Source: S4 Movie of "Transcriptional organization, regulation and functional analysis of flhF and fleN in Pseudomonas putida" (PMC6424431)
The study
The authors examine how the genes flhF and fleN are transcribed in the soil bacterium Pseudomonas putida, and test what deleting them does to flagella, motility, surface attachment and biofilm formation. The wild type carries a tuft of flagella at one pole. In other bacteria, FlhF is linked to where flagella are placed and FleN (FlhG) to how many are made.

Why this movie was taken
It is one of four movies of live cells near a surface, one per strain (wild type KT2442, ΔflhF, ΔfleN and the double mutant). This one shows the double mutant ΔflhF-fleN (MRB78, derived from KT2442), with both genes completely deleted. It is a single-panel greyscale light microscopy video with no fluorescent marker; the small dark bodies are bacteria. The black side bars are not part of the field. No clock or scale bar is visible in the frames supplied, and frame interval and scale are not stated. About half of the 899 frames are repeats.

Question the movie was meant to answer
Do cells lacking both flhF and fleN move near a surface, and if so, what are their paths, speed, stops, turns and body orientation like?

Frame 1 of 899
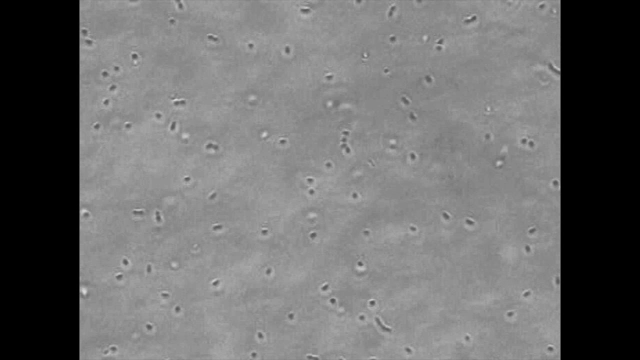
These are Pseudomonas putida cells lacking both FlhF and FleN, seen close to a surface, and the movie asks whether they can still swim. In the wild type, membrane-embedded motors driven by ion flow turn a tuft of helical flagella at one pole. The tuft pushes, pulls or wraps round the rod (PMC5711944), and a change in motor rotation redirects it. In related polar flagellates, FlhF, a GTPase, marks the pole where the flagellar base is assembled, while FleN, an ATPase, restrains the master activator FleQ and so limits flagellar number. The double loss can be severe: most Vibrio alginolyticus cells lacking both homologues make no flagella, and a few make lateral ones (PMC7226244). P. putida need not behave alike. The flagella are too thin to see here, so swimming must be inferred from how the bodies move.

The population is sparse and mostly single, so neighbours should rarely obstruct one another. Some cells lie flat as short rods, while others look nearly round, probably because they are tilted or end-on to the surface. Paired bodies with a waist are probably dividing, and a few long, curved cells may have delayed separation. Blurred, bright bodies lie out of focus, so cells occupy several depths. A single frame cannot separate swimming, Brownian drift and attachment; sustained, directed paths differing between neighbours would indicate working flagella.

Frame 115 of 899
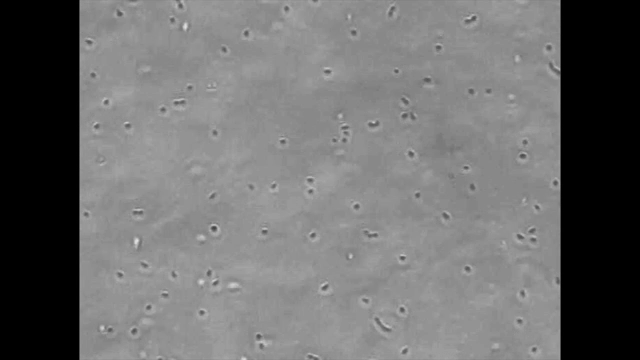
The mutant population behaves as two groups: cells held at the surface and cells that swim. About half the bodies, including both long curved cells and several waisted pairs, keep their place throughout, so they are probably attached. Attachment without FlhF and FleN probably relies on adhesins such as LapA, the main one in early P. putida biofilms (PMC4278767).

Between these fixed cells, others run along smooth arcs, usually covering somewhat under one body length between successive new images. About three quarters of the followed path segments curve clockwise, and a few make whole loops several body lengths across. Fixed neighbours rule out stage drift, and curved paths in different directions argue against flow and Brownian motion. Flagella therefore very probably still work. In the wild type, pushing cells near a coverslip turn right and pulling cells left (PMC5711944), so most of these cells may be pushers, if the viewing side matches.

Some attached cells turn without leaving. At lower left, one switches between flat and nearly round and changes heading, probably held by one end. Near the right edge, another lies still at first, then from about frame 41 pivots steadily clockwise about a fixed point, as expected if a flagellar motor drives a tethered body.

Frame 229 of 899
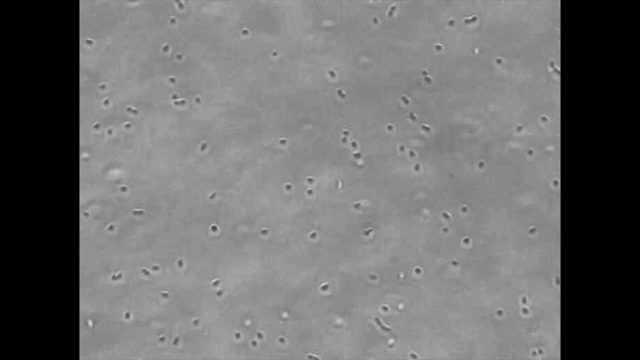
Cells still divide between held and swimming, and a new pair now settles. At upper left, a waisted pair swims in around frame 193, comes to rest within a few images and stays. It starts almost horizontal, then turns slowly clockwise by about 20 to 30 degrees without leaving. Its grip is probably firm enough to hold yet loose enough to twist, and either weak flagellar torque or a settling adhesive bond could turn it. A single cell also joins the end of the nearby horizontal pair, from about frame 163, and creeps round onto its upper side.

The tethered cell at lower left alternates between nearly round and tilted at one spot. A neighbour farther left swings its long axis while shifting little, and later in the interval most of its steps are clockwise, which favours a motor over Brownian motion. The pivoting cell near the right edge pauses around frames 161–200, then resumes clockwise.

Attachment can be brief: below the tethered cell, another settles around frame 155, stays until about 211, then leaves. An elongated, out-of-focus cell turns over repeatedly as it advances past the fixed waisted pair. Swimmers still curve mostly clockwise, in about three quarters of the followed segments. Flagellar number and placement remain unknown.

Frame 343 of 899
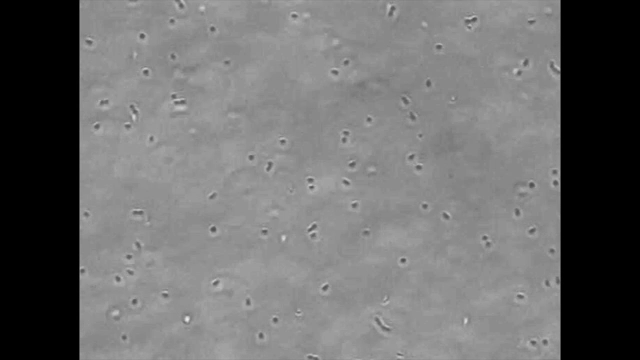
The mutant still exchanges cells between the surface and the liquid, and some long-held cells change state. Near the centre, the lower of two stacked cells, held since the start, is gone by frame 257, so even lasting attachment can end. The newly settled pair at upper left keeps turning clockwise, from about 30 to nearly 60 degrees past horizontal, without leaving its spot. Steady turning in one direction fits a sustained torque better than random jostling, though its source cannot be seen. The tethered cell at lower left is nearly round at first, then lies flat for much of the interval, swinging through many directions, consistent with a hold near one pole. The fixed waisted pair and diagonal neighbour keep their orientation, so they are probably bound along more of the body.

Near the centre, a waisted cell arrives beside a held one and stays within about two body lengths, rocking and turning, briefly on end; it is probably loosely attached. The pivoting cell near the right edge turns clockwise again, then stops around frame 330.

Swimmers cross between them: about four fifths of the followed segments curve clockwise, with whole loops only in that direction. Residual swimming is very probable, and the attached population does not visibly build up.

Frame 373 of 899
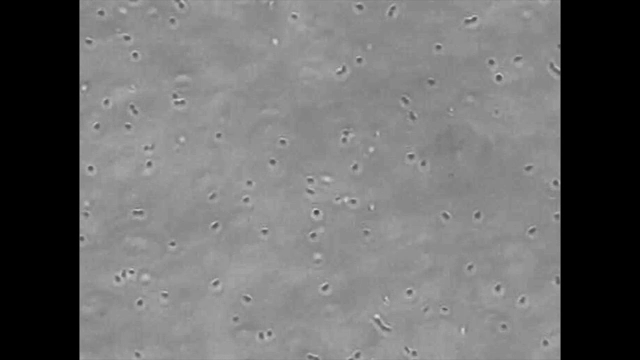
The mutant cells are still exchanging between surface and liquid, and this interval shows an intermediate behaviour: slow movement along the surface. Near the centre, the waisted cell previously judged loosely attached stands on end beside its held neighbour, lies flat, then creeps away in small steps, ending two to four body lengths off and nearly round again. The neighbour stays put, so stage drift is excluded. A weak contact that slides or repeatedly re-forms is probable, driven by Brownian motion or feeble flagellar thrust.

At left, above the fixed waisted pair, a cell holds its spot for several views, shifts slightly, and then its spot is empty. It probably detached, and a cell just below may be the same one. The tethered cell to the right of that pair swings through several orientations in almost the same place, so its tether persists. At upper left, the settled pair barely turns, while the pivoting cell near the right edge stays stopped.

The swimmers contrast with all of these: every path long enough to measure here bends clockwise, covering close to a body length between new images. Such directed movement beside creeping and fixed cells supports residual flagellar swimming.

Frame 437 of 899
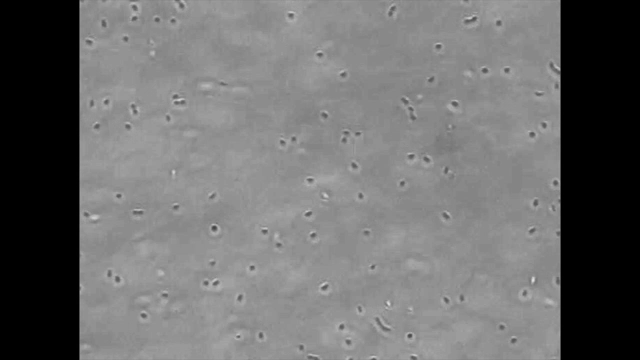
Two tethered cells now differ in how they are held. At lower left, the pivoting cell starts tilted, then becomes nearly round and stays so for the rest of the interval, probably standing on one pole. Such a lasting posture argues against continual wobbling, at least here. It could reflect a firmer polar contact, and spinning about the long axis would be invisible. Near the right edge, another tethered cell does the opposite: still at first, it resumes steady clockwise pivoting from about frame 411, taking roughly eight new images per turn. Brownian motion should not keep one direction for so long, so a motor that stops and restarts is probable.

The fixed waisted pair and diagonal neighbour keep their orientation, as expected if they are bound along more of the body. The upper-left pair creeps clockwise towards vertical.

Swimmers come close to held cells without joining them, almost touching the waisted pair in two views. Attachment can also end: right of centre a cell holds its place, changing its tilt, until about frame 399, then its spot is empty. About three quarters of the followed swimming segments bend clockwise, the rest being mostly nearly straight. Attached cells show no obvious net build-up.

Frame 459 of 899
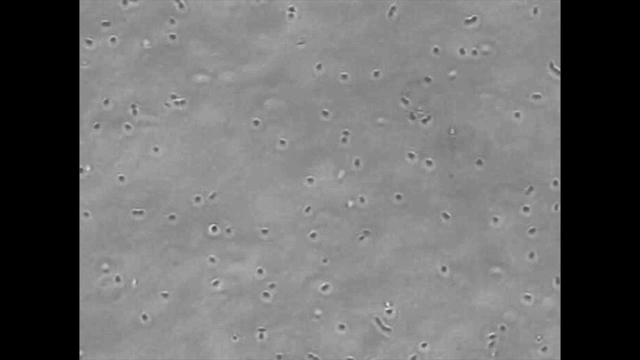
Swimming in curves along the surface is clear beside the held cells. Between the fixed waisted pair and the upright tethered cell, one cell moves down, across and back up in a nearly closed loop a few body lengths wide. Above the pair, two others arc in different directions, one rising and then bending right, the other descending and bending left. All three turn clockwise as viewed, which argues strongly against uniform flow or Brownian drift.

In flagellated bacteria, the rotating flagella and counter-rotating body feel opposite drag near a wall, bending the path into circles. Wild-type P. putida shows this effect (PMC5711944). Working flagella are therefore very probable without FlhF and FleN. The tight loop might reflect off-axis thrust, but flagellar placement remains unseen.

Another cell comes into focus near the diagonal neighbour, slows and curls tightly there for the last few views. It may be starting to attach, but it still moves, so a pause or a tight turn is as likely. The upright tethered cell remains upright, while the tethered cell near the right edge keeps pivoting clockwise through the whole interval.

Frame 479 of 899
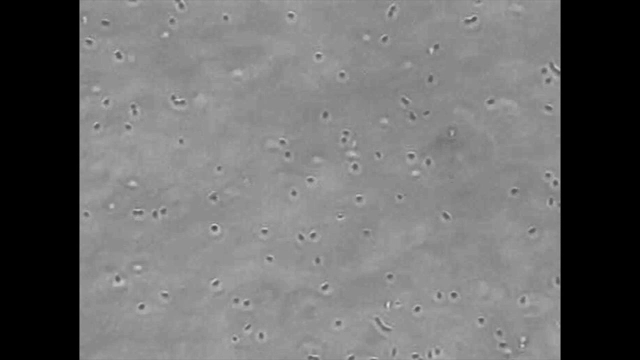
Mutant cells are swimming beside attached ones at different speeds, and several still curve clockwise. The cell that slowed beside the diagonal neighbour leaves for the fixed waisted pair, so its stay was a pause or a very brief contact. Another swimmer arcs down and back round to the pair, and the two end about a body length apart, without visibly joining it.

A third cell climbs past the upright tethered cell to the diagonal neighbour. There the two outlines probably overlap, so the neighbour's rounder look need not mean that it has tilted. A fourth, starting to the right of the tethered cell, bends right. The last two cover up to twice the distance per view of the first two, perhaps because of differences in flagellar number, motor output or drag near the surface. These differing paths strengthen the case for working flagella without FlhF and FleN; the tethered cell and waisted pair stay anchored.

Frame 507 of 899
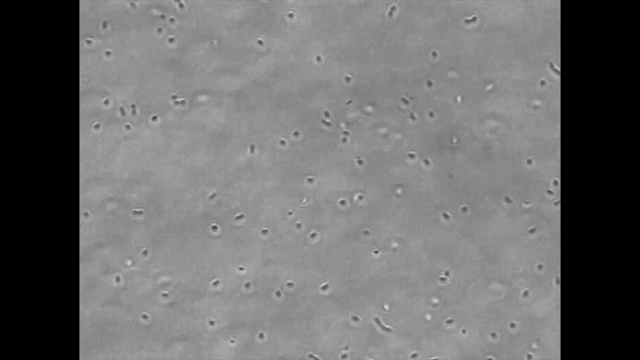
The mutant swimmers meet held cells and move on, so contact alone does not capture them. The two cells beside the fixed waisted pair have left its side by the next view. A cell to the pair's right then probably takes a nearly straight path past the upright tethered cell, which keeps its spot. Stretches where all travellers advance little probably reflect repeated frames, not coordinated pausing.

Farther up on the left, a swimmer descends, probably overlaps a held upright pair, and emerges on its other side, lying alongside it. Its turn is again clockwise, which fits flagellar swimming with wall drag, although the encounter itself could have redirected it. Nearby, a blurred cell lingers and then becomes sharp, probably approaching the surface; attachment is not established.

The flat neighbour shows its diagonal posture again once its visitor leaves, supporting the earlier overlap explanation. Working flagella remain the best explanation, with their number and placement unseen.

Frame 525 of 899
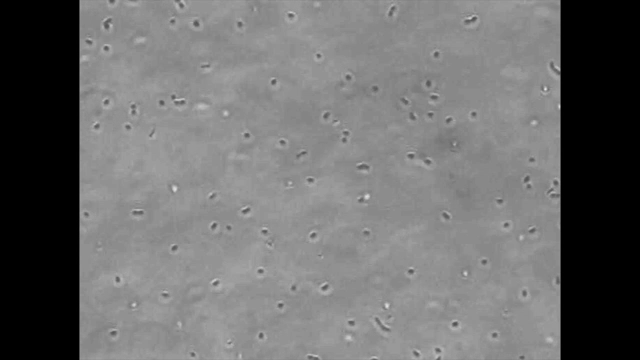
Mutant cells now show circling at two scales, strengthening the case for working flagella without FlhF and FleN. Near the centre-left, a swimmer rounds a held cell, passing below it and climbing on its far side in a clockwise half-loop two to three body lengths out. The held cell stays put, so flow cannot explain the path. Two others also curve clockwise, one passing the held cluster without being caught.

Beside the upright tethered cell, another barely travels, yet its long axis turns in order through about one clockwise revolution. Random jostling would rarely produce this. A motor turning a loosely anchored body, or off-axis thrust driving a very tight circle, is more probable; sampling is too sparse to fix its rate.

Not all paths curve this way: a faster cell runs nearly straight, bending slightly counterclockwise, its body sometimes angled off its path. Flagellar number or placement probably varies between cells, but remains unseen. The tethered cell itself finally leans over, anchor intact.

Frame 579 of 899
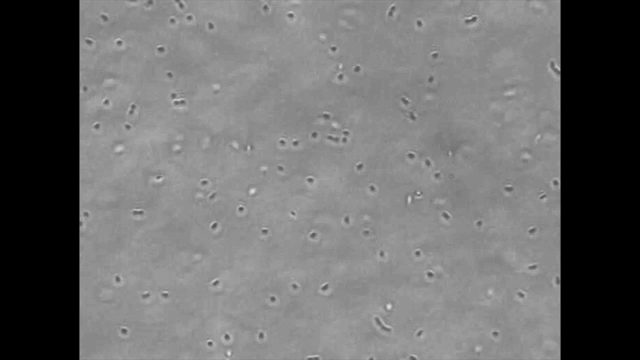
The double mutant keeps its two-state behaviour: swimmers meet held cells repeatedly, but neither group visibly takes over. On the right, a loose group near the surface disperses within a few views, leaving two held cells in place. Nearby attached cells do not move with those that leave, which fits independent swimming better than flow. One member lingers, turning its body repeatedly while hardly travelling, and the tethered cell near the right edge still pivots clockwise, so torque without progress is probably common.

At upper left, the held pair passes through vertical and goes on turning clockwise by about 25 degrees, as it has done slowly since it settled. The turn is gradual, so it needs no knock; a swimmer passes alongside during it, and any push is a guess. Sustained torque on a loose anchor fits better.

Around the diagonal neighbour, cells overlap it or pause beside it in several views, yet it keeps its posture. Blurred cells pass through the space between, so exchange with the liquid continues. Swimmers still favour clockwise arcs, in about seven of every ten followed segments, with several bending the other way. Attached cells show no clear build-up.

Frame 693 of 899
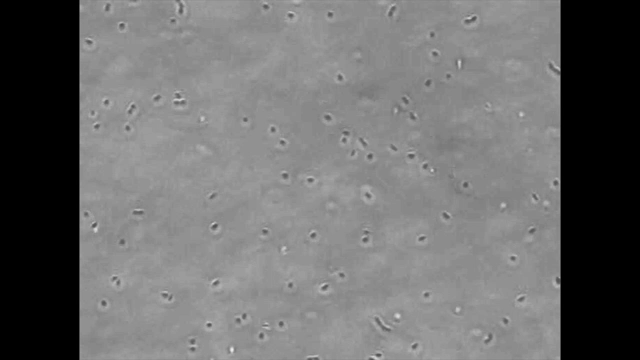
The held mutant cells keep their anchors while their torque changes. At upper left, the pair finishes its slow clockwise turn early in the interval, having swept more than 100 degrees since it landed, and then holds that angle. Its contact has probably stiffened or spread, or the torque on it has faded. Near the right edge, the pivoting cell stops by about frame 620, though still attached, so probably its motor stopped or a second contact formed.

The tethered cell at lower left rises from a tilt, stays nearly round for most of the interval, then leans again without leaving its spot. A visitor touches it earlier and moves on, so a loose polar contact that lets it move by itself is the simpler explanation. The fixed waisted pair and diagonal neighbour do not turn, and no waist visibly separates, so the movie is probably short relative to division.

Beside the long curved cell, a bright, out-of-focus body creeps by only one or two body lengths. If it is a cell, it is probably weakly held or poorly motile, unlike the swimmers, which bend clockwise in about three quarters of the followed segments and sometimes make whole loops. Attached cells still show no clear build-up.

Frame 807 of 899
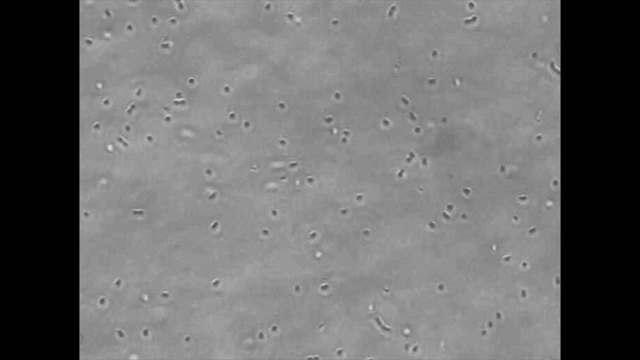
The double mutant keeps exchanging swimmers without dislodging its anchored cells. At upper left, the leaning waisted pair meets several visitors, one abutting or overlapping its upper end, yet keeps its angle. Passing contact therefore does not readily reorient a held cell, although force and point of contact may matter. The tethered cell alternates between rounder and tilted postures, mostly with no visitor near, so Brownian motion or its own flagellar torque on a loose polar contact is more likely. Near the right edge, the stopped cell starts pivoting clockwise again from about frame 760, in the same direction as before. That restart favours a motor that switches off and on, or a second contact that let go.

The companion of the horizontal pair, beside it for hundreds of frames, lifts away around frame 765, and a cell, perhaps the same one, then hovers just above. In the last two views, a cell remains below this cluster, probably the start of a weak attachment, but most pauses end in departure. The bright body beside the fixed curved cell creeps another two or three body lengths in the same direction; slow drift is as plausible as feeble motility. Swimmers bend clockwise in about two thirds of the followed segments, and attachment shows no clear build-up.

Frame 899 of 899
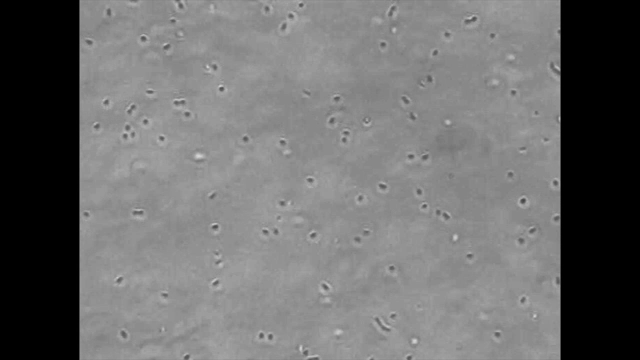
The double mutant still exchanges swimmers at the surface to the end, and contacts both form and fail. At upper left, a cell settles by about frame 823 beside the held cell below the leaning pair and stays, with a third arriving in the last view. Another settles by the nearby horizontal pair from about 855, while the cell hovering at that pair's upper side leaves around 841. These are probably early attachments, balanced by departures, so build-up is not established.

The tethered cell at lower left swings, stands upright and tilts again, and the one near the right edge pivots clockwise to the last frame, still without reversing; motor torque on a loose tether is the best explanation for the latter. The fixed waisted pair and diagonal neighbour hold. Swimmers repeatedly cross or touch the long curved cell without turning it, while the bright body beside it creeps on in one direction, favouring slow drift.

Overall, flagellar motility very probably persists without FlhF and FleN: about seven in ten followed segments still bend clockwise here, and whole loops occur. Flagellar number, placement and absolute speeds remain unresolved, as does any deficit relative to wild type.

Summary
Flagellated bacteria swim when ion-driven motors turn helical flagella, and they stay on surfaces through adhesive contacts. These ΔflhF-fleN cells did both from frame 1 to 899 (no time scale was supplied). About half the bodies kept their places, including the long curved cell and the waisted pair at lower left. Others swam along smooth arcs or came and went between the liquid and the surface, and the attached number stayed nearly constant.

Contacts varied in strength. Some cells never turned. A tethered cell at lower left tilted, stood upright or swung around an anchor, probably one pole. Another, near the right edge, pivoted clockwise for long stretches from about frame 41, with pauses around 161–200, 331–410 and 605–755, and was never seen to reverse for long. A waisted pair settled at upper left around frame 195, turned slowly clockwise by over 100 degrees until about 610, then held still. Long-held cells also left: one near the centre by 257, and the companion of the horizontal pair around 765.

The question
Largely answered. Yes, many double-mutant cells move near the surface, very probably by flagella: curved paths in different directions beside fixed neighbours, and steady pivoting, are not expected from drift, flow or Brownian motion. Of about 500 followed segments (some cells counted more than once), roughly 74% bend clockwise, 13% counterclockwise and the rest run nearly straight; some close whole loops several body lengths across. Swimmers usually cover somewhat under one body length between new images, with about a threefold range; absolute speed cannot be given. Brief pauses occur near held cells, although repeated frames can mimic stops. Sharp reversals are rare: only two candidates were found. Bodies change tilt, and one fast swimmer's body was sometimes angled off its path. Flagella are not visible. In the companion movies, ΔfleN has as many swimmers per image as the double mutant but less clockwise bias, while the wild-type and ΔflhF fields are mostly attached cells with very few followed swimmers, so any deficit from wild type cannot be judged.

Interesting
1. *The clockwise bias is strong.* In wild-type P. putida near a coverslip, pushing cells turn right, pulling cells left and wrapped cells run mostly straight (PMC5711944). The bias may mean that most cells here push and seldom switch, while the ΔfleN paths are straighter. Misplaced flagella might also tighten the curves. Confidence is moderate for the difference, low for the cause, since cell density and focus also differ between movies. Test: track full-rate video while imaging dye-labelled flagella.

2. *Some anchored cells turn in one direction.* The cell near the right edge takes roughly eight to ten new images per turn, stops for long periods, and restarts clockwise; the upper-left pair turned far more slowly. A motor on a loose tether could explain the first, with stops from the motor or a second contact. Confidence is high for the steady pivoting, moderate for a motor, low for the pair's torque. Test: high-speed imaging, with paralysed-motor mutants as controls.

3. *Contact rarely becomes lasting attachment, and lasting attachment can end.* Most visitors leave, a few stay, and some long-held cells depart, keeping the attached number steady. Adhesin display or flagellar arrangement may vary between cells. Confidence is high for the steady number, low for the cause. Test: measure dwell times in all four strains and in adhesin mutants, with adhesin labelling.

